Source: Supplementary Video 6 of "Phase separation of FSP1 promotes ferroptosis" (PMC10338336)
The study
The authors look for inhibitors of human FSP1, a protein that protects cells from ferroptosis (cell death driven by lipid peroxidation), and examine how one compound, icFSP1, acts on FSP1 in cells.

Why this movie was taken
It is a fluorescence recovery after photobleaching (FRAP) test of FSP1 foci, which the authors call condensates. The cells are Pfa1 mouse immortalised fibroblasts, wild type for Gpx4, stably overexpressing human FSP1 fused to EGFP and a Strep tag, treated with 2.5 µM icFSP1 for 240 min before the test. Single greyscale panel: white is hFSP1–EGFP–Strep signal. Small coloured squares appear to mark the areas selected for bleaching; the meaning of each colour is not given. In the method, one image is taken before bleaching, the selected areas are bleached at maximum laser power, and imaging continues at about 5 s intervals (LSM880 confocal, ×63). No clock is printed. Scale bar 5 µm.

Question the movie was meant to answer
How does the FSP1–EGFP signal in the selected areas behave over time after bleaching, compared with signal elsewhere in the cell?

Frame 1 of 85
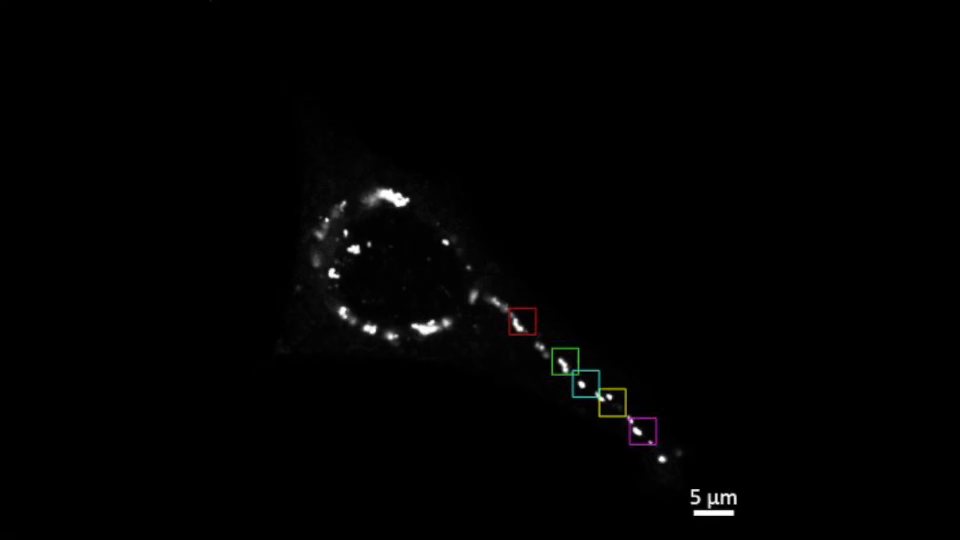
FSP1 is an oxidoreductase that uses NAD(P)H to reduce ubiquinone and vitamin K at membranes; the reduced forms trap lipid radicals and so hold back ferroptosis. In other work, N-terminal myristoylation anchors FSP1 to membranes, so untreated cells would be expected to show it spread over membranes rather than in spots. This fibroblast has had icFSP1 for four hours, and most of its visible FSP1–EGFP is now concentrated in discrete foci, with only a very faint haze left to outline the cell. Foci and irregular clusters ring a large dark region, probably the nucleus, and others line up along a thin cell process. Some are compact and oval, while others are elongated or lumpy, perhaps several foci touching, so shape alone does not tell whether they are liquid, gel-like or solid.

Bleaching will test that by destroying EGFP fluorescence without removing the protein: signal can return only if unbleached FSP1 moves in, from the dilute pool or from the rest of a partly bleached focus. The five selected areas along the process still contain bright foci, so this appears to be the pre-bleach state. The perinuclear clusters and the focus near the tip of the process lie outside them and can serve as unbleached references.

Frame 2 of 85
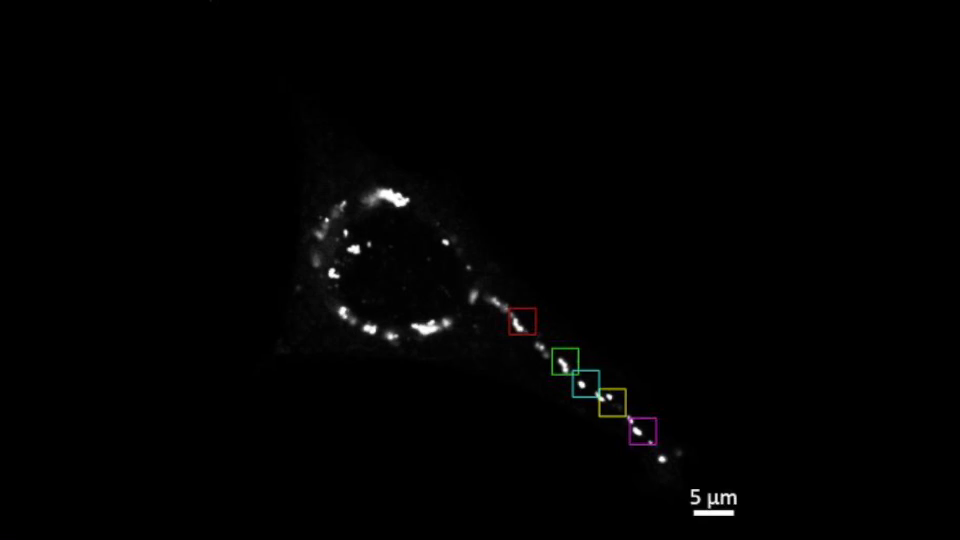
The FSP1–EGFP foci have not visibly changed: those in all five selected areas keep their brightness, outline and position along the process, as do the perinuclear clusters and the focus near the tip. The bleach has therefore not yet reached this protein, and the cell is still in its pre-bleach state.

The match is so close that even the faint specks and haze look the same. Because the method takes only one image before bleaching, this is probably that same exposure shown again, so it should not be read as evidence that the foci are immobile or that FSP1 is not exchanging. Even in a genuinely new image, molecules could swap in and out of a focus at balanced rates without changing its brightness, and only bleaching would reveal that turnover.

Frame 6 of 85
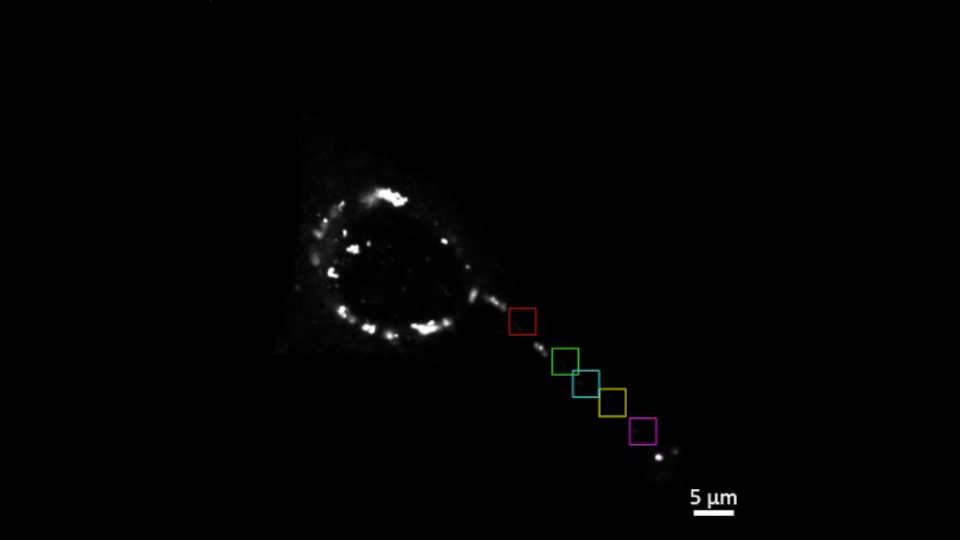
The bleach has now destroyed nearly all the EGFP fluorescence of FSP1 in the five selected areas. The foci there have gone dark together, leaving only barely visible traces where some stood. FSP1 itself has not necessarily left: the protein and the foci are probably still in place but unlit, because dissolution would not be expected to stop at the edges of the selected areas. The focus near the tip and the perinuclear clusters remain bright; the cluster between the first two areas also survives but has lost perhaps a fifth of its signal, probably to stray bleaching light.

Dilute FSP1 behaves differently from the foci. Haze has faded by roughly three-quarters along the process, even well outside the selected areas, while haze on the far side of the nucleus is unchanged. This fits a mobile pool that was bleached as it passed through, although stray light could have added to the loss. Because whole foci were bleached, mixing within a focus can contribute little, so refilling must come mainly from this pool, which was already faint and is now depleted. No refilling is evident yet, but so soon after bleaching this cannot separate slow exchange from none. The tip focus has jumped about 0.5 µm toward the cell body since the pre-bleach image, so the process may be shortening.

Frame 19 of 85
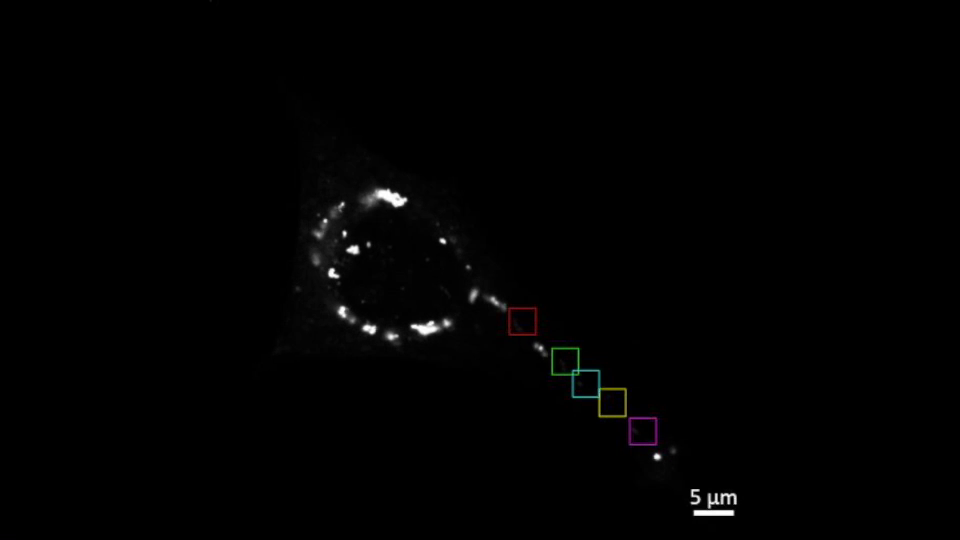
The bleached foci are regaining very little FSP1–EGFP. All five areas remain almost dark, although the faint traces have become slightly more distinct, a gain of only about 1–2% of what was lost. Each image is held for four or five frames, so this is only the third new exposure since the first after bleaching, and about 15 s have passed at 5 s per exposure. That is still enough for a freely diffusing protein to cross an area about 3.5 µm wide. Exchange into the foci is therefore slow so far, either because FSP1 is held tightly inside them or because little bright protein is free to enter; with whole foci bleached, these cannot yet be separated.

The unbleached cluster between the first two areas has not dimmed further, so it is not visibly feeding its dark neighbours. The perinuclear clusters stay bright, which argues against general photobleaching hiding recovery. They keep their lumpy outlines, but a quarter of a minute is too short to say much about whether they could round up or fuse. The tip focus and its dim neighbour have crept about 0.2 µm toward the cell body, probably with the process itself.

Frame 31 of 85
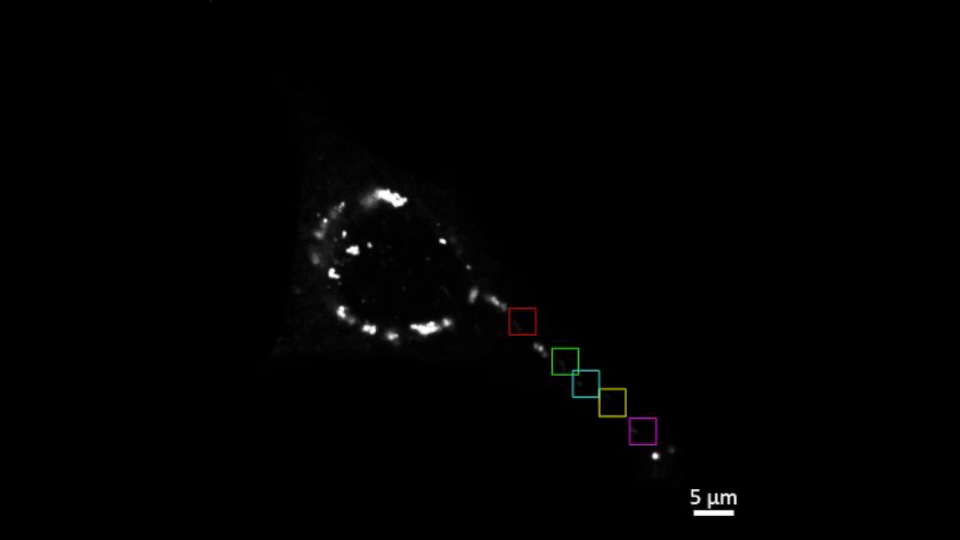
The bleached foci are still barely exchanging FSP1. About 30 s have passed since the first image after bleaching, counting separate exposures at 5 s, and the traces have brightened slightly in all five areas, but only to about 2–4% of the signal lost. Most FSP1 there is probably held in place, though a scarce supply of bright dilute protein could also limit refilling. Haze along the middle of the process is returning faintly too, by about a sixth of its loss, which suggests that some bright dilute FSP1 is already moving back in.

The unbleached perinuclear clusters keep their brightness and irregular outlines, with no fusion or rounding, so the lasting darkness remains specific to the bleached areas.

The tip focus and its dim neighbour have moved about another 0.25 µm toward the cell body, while the cluster between the first two areas has stayed put. This points to slow retraction or transport near the tip rather than movement of the whole process. If that focus reached the fifth area, its signal would rise by displacement, not molecular exchange.

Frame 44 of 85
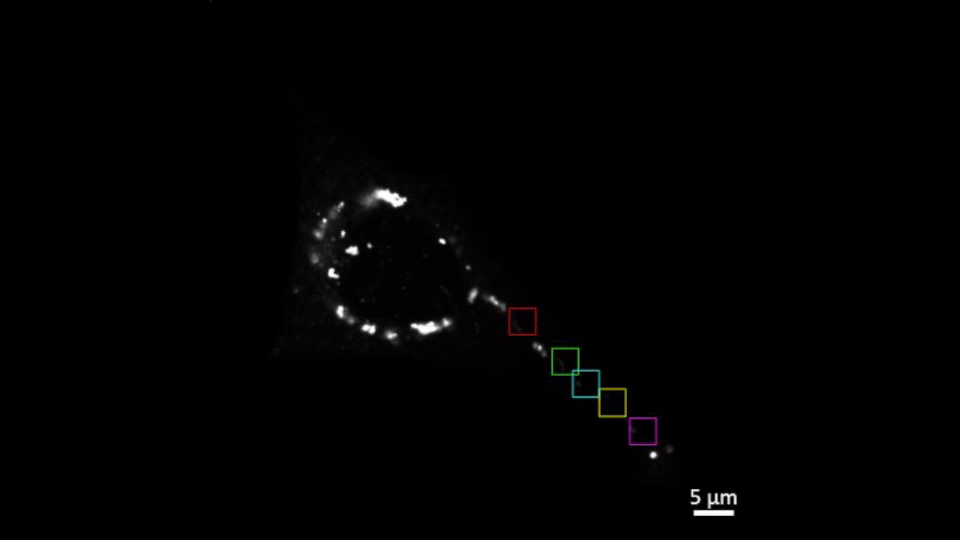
The bleached foci still have exchanged only a few per cent of their FSP1. About 45 s have passed since the first image after bleaching, at 5 s per exposure, and the traces stand at roughly 3–5% of the signal lost. Some of even this small gain could be bleached EGFP recovering on its own or returning haze. No new bright foci have appeared, so the dilute pool is not visibly supplying enough FSP1 to refill old foci or build new ones. This still does not separate tight binding inside the foci from a scarce supply.

Around the probable nucleus, touching lumps remain distinct and keep their brightness. Even neighbours in contact are not merging, which is compatible with a viscous or gel-like state or with tethering, though less than a minute is a short test.

The tip focus and its dim neighbour moved another roughly 0.3 µm toward the cell body, about 1 µm per minute, with their spacing nearly unchanged. The faint trace in the fifth area has edged the same way. Such slow, shared movement fits retraction of the tip better than the motor transport I allowed for earlier, which usually runs far faster.

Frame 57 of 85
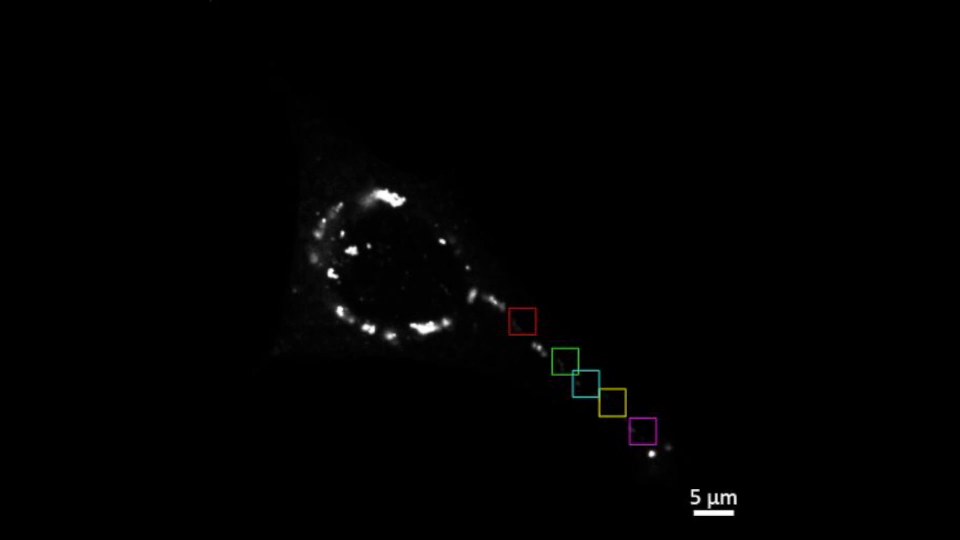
FSP1 shows no further clear exchange between the bleached foci and the rest of the cell. About a minute has passed since the first image after bleaching, at 5 s per exposure, and the five areas hold only faint traces, still near 4% of the signal lost: the early creep has almost levelled off. Unbleached perinuclear foci keep their brightness, irregular shapes and separate lobes, so the difference between bleached and unbleached protein persists. A continued lack of exchange fits FSP1 held in a slowly rearranging assembly, with scarce bright dilute protein still a possible limit.

The tip focus and its dim neighbour moved about another 0.25 µm toward the cell body. The faint trace in the fifth area has continued the same way and now meets that area's edge, as if a mostly dark focus were carried along with the process. A second, fainter spot now shows inside the fifth area; it is probably the small focus that stood at the area's corner before bleaching, brought inward. Fluorescence measured in that fixed area could therefore change without FSP1 exchange. Some foci around the nucleus shifted by up to about 0.1 µm while those at the base of the process hardly moved, so slight cell movement or stage drift can account for only part of the tip's motion.

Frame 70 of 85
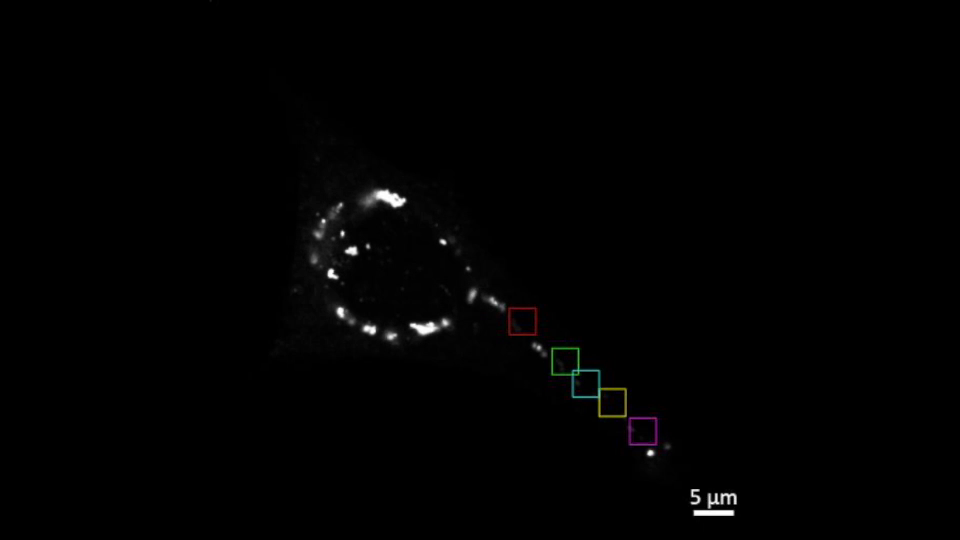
FSP1 in the bleached foci remains almost entirely unexchanged. About 75 s have now passed since the first image after bleaching, at 5 s per exposure, and all five areas still hold only faint traces, at about 3–5% of the signal lost, including the one at the edge of the fifth area. The nearby unbleached cluster and the perinuclear foci keep most of their brightness and their lobed outlines, so there is no visible transfer of FSP1 from bright to dark foci. This near-plateau makes a rapidly exchanging liquid less likely, although a scarce supply of bright dilute FSP1 could still contribute.

The tip focus and its dim neighbour crept only about 0.15–0.2 µm further toward the cell body, slightly less than over the previous stretch, so retraction may be slowing. Several foci along the lower side of the probable nucleus shifted about 0.1 µm in roughly the opposite direction, toward the process. If real, these opposing movements cannot be stage drift alone and probably include slight deformation of the cell.

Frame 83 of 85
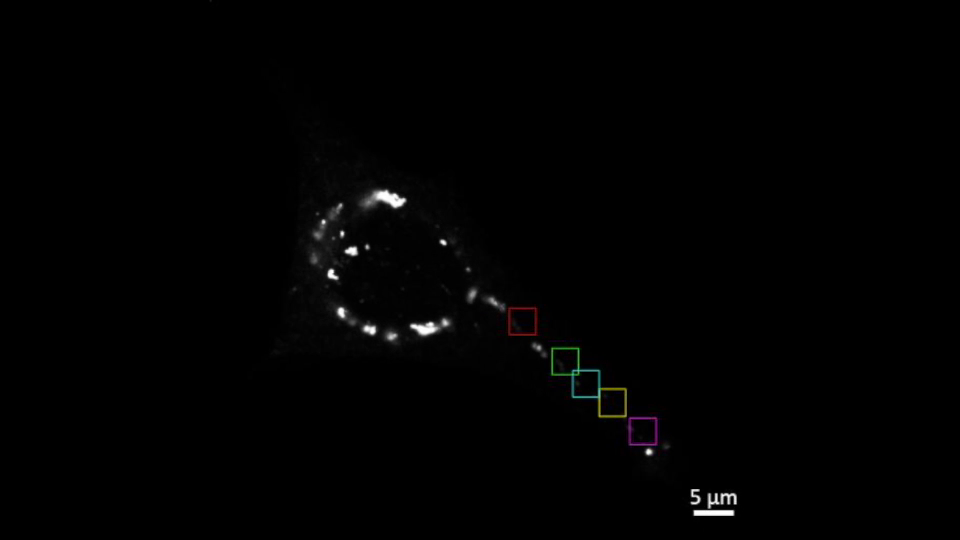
FSP1 in the bleached foci stays nearly unexchanged to the end of the recording. About 90 s have passed since the first image after bleaching, at 5 s per exposure, and the traces hold only some 3–5% of the signal lost. Dilute haze along the process, by contrast, has regained roughly a third to a half of its loss, although it is so faint that this figure is rough. Some FSP1 is therefore mobile and reaching the bleached stretch, yet little of it is entering the foci or staying there. The perinuclear clusters keep their separate lobes and the cluster between the first two areas is only slightly dimmer than just after bleaching. Over this minute and a half, most FSP1 in the foci behaves as an immobile fraction, probably held in a gel-like or more solid assembly. Slower exchange over many minutes, or a liquid-like interior starved of bright dilute FSP1, is not excluded: bleaching only part of one focus would test that, by showing whether molecules mix within it.

The tip focus and its dim neighbour crept another 0.2 µm or so toward the cell body, at least as far as in the previous stretch, so the slow retraction continues. The focus remains just outside the fifth area and has not added its signal there.

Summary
FSP1 normally protects membranes by reducing ubiquinone and vitamin K, which trap lipid radicals. After four hours of icFSP1, this fibroblast holds most of its visible FSP1–EGFP in foci around the probable nucleus and along a thin process. The 85 frames hold only about 20 separate exposures, each repeated for several frames: one before bleaching (frames 1–5), then new ones from frame 6, spanning about 90 s at 5 s each. Bleaching darkened the foci in five selected areas and also removed about three-quarters of the dilute haze along the process. Over those 90 s the bleached foci regained only about 3–5% of their lost signal, while the faint haze regained roughly a third to a half. Unbleached foci stayed bright, lobed and separate. FSP1 in the foci therefore exchanged very little on this timescale, although some dilute FSP1 was mobile. A gel-like or more solid assembly is the likeliest reason, but a scarce supply of bright dilute FSP1 could also limit refilling, because whole foci were bleached. The process meanwhile drew slowly inward: the focus near its tip moved almost 2 µm toward the cell body, without bringing bright signal into the fifth area.

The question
FSP1–EGFP in the selected areas falls almost to background and barely recovers, while signal elsewhere persists. Frames 1 and 6 show the loss; the small gain in all five areas comes mainly by about frame 44 (45 s), and frames 57, 70 and 83 show a near-plateau. The lasting brightness of the perinuclear foci and, to within about a tenth after the bleach, of the cluster between the first two areas argues against general photobleaching masking recovery. Because the display clips the brightest foci, the true recovered fraction is probably smaller still. In the paper's companion movie, foci after 120 min of icFSP1 regain a little over half of their lost signal on the same exposure schedule, so slow exchange is not a fixed property of these foci or a failure of the assay. That cell also holds much more dilute FSP1, so stiffening of foci and a dwindling supply could both contribute. The movie answers the question clearly for this one cell. It answers only partly what state the foci are in: in other systems, whole-structure bleaching reports exchange dynamics and does not by itself show whether a structure is liquid, and slow whole-droplet recovery can hide fast internal mixing (PMC9758202).

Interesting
First, the faint traces, most clearly in the fifth area, shift toward the cell body, less than the tip focus does. Dark foci probably persist and ride along as the process shortens. I am moderately sure; a second tag in a different fluorophore would reveal bleached foci.

Second, the tip focus moved about 0.5 µm between the pre-bleach image and the first image afterwards, then about 0.07 µm per exposure, or 0.9 µm per minute. At that later rate the first step would need about 30 s, so either the bleaching pause was long or bleaching light hastened retraction, which could also have been under way already. I am unsure; longer pre-bleach imaging and mock bleaching of cell-free areas would test this.

Third, neighbouring foci touch throughout the minute and a half without merging and are strung around the probable nucleus and along the process. They may be stiff, or tethered to membrane or cytoskeleton. Other work describes displacement of FSP1 from membranes as leading to phase separation in the cytosol (PMC13228647), which would make direct membrane anchoring less likely. I am confident that no fusion is visible, but not of the cause, and 90 s is short: in another companion movie, small foci give way to large perinuclear clumps over hours. Partial bleaching of single foci would test internal mixing, and co-imaging membrane or microtubule markers would test tethering.

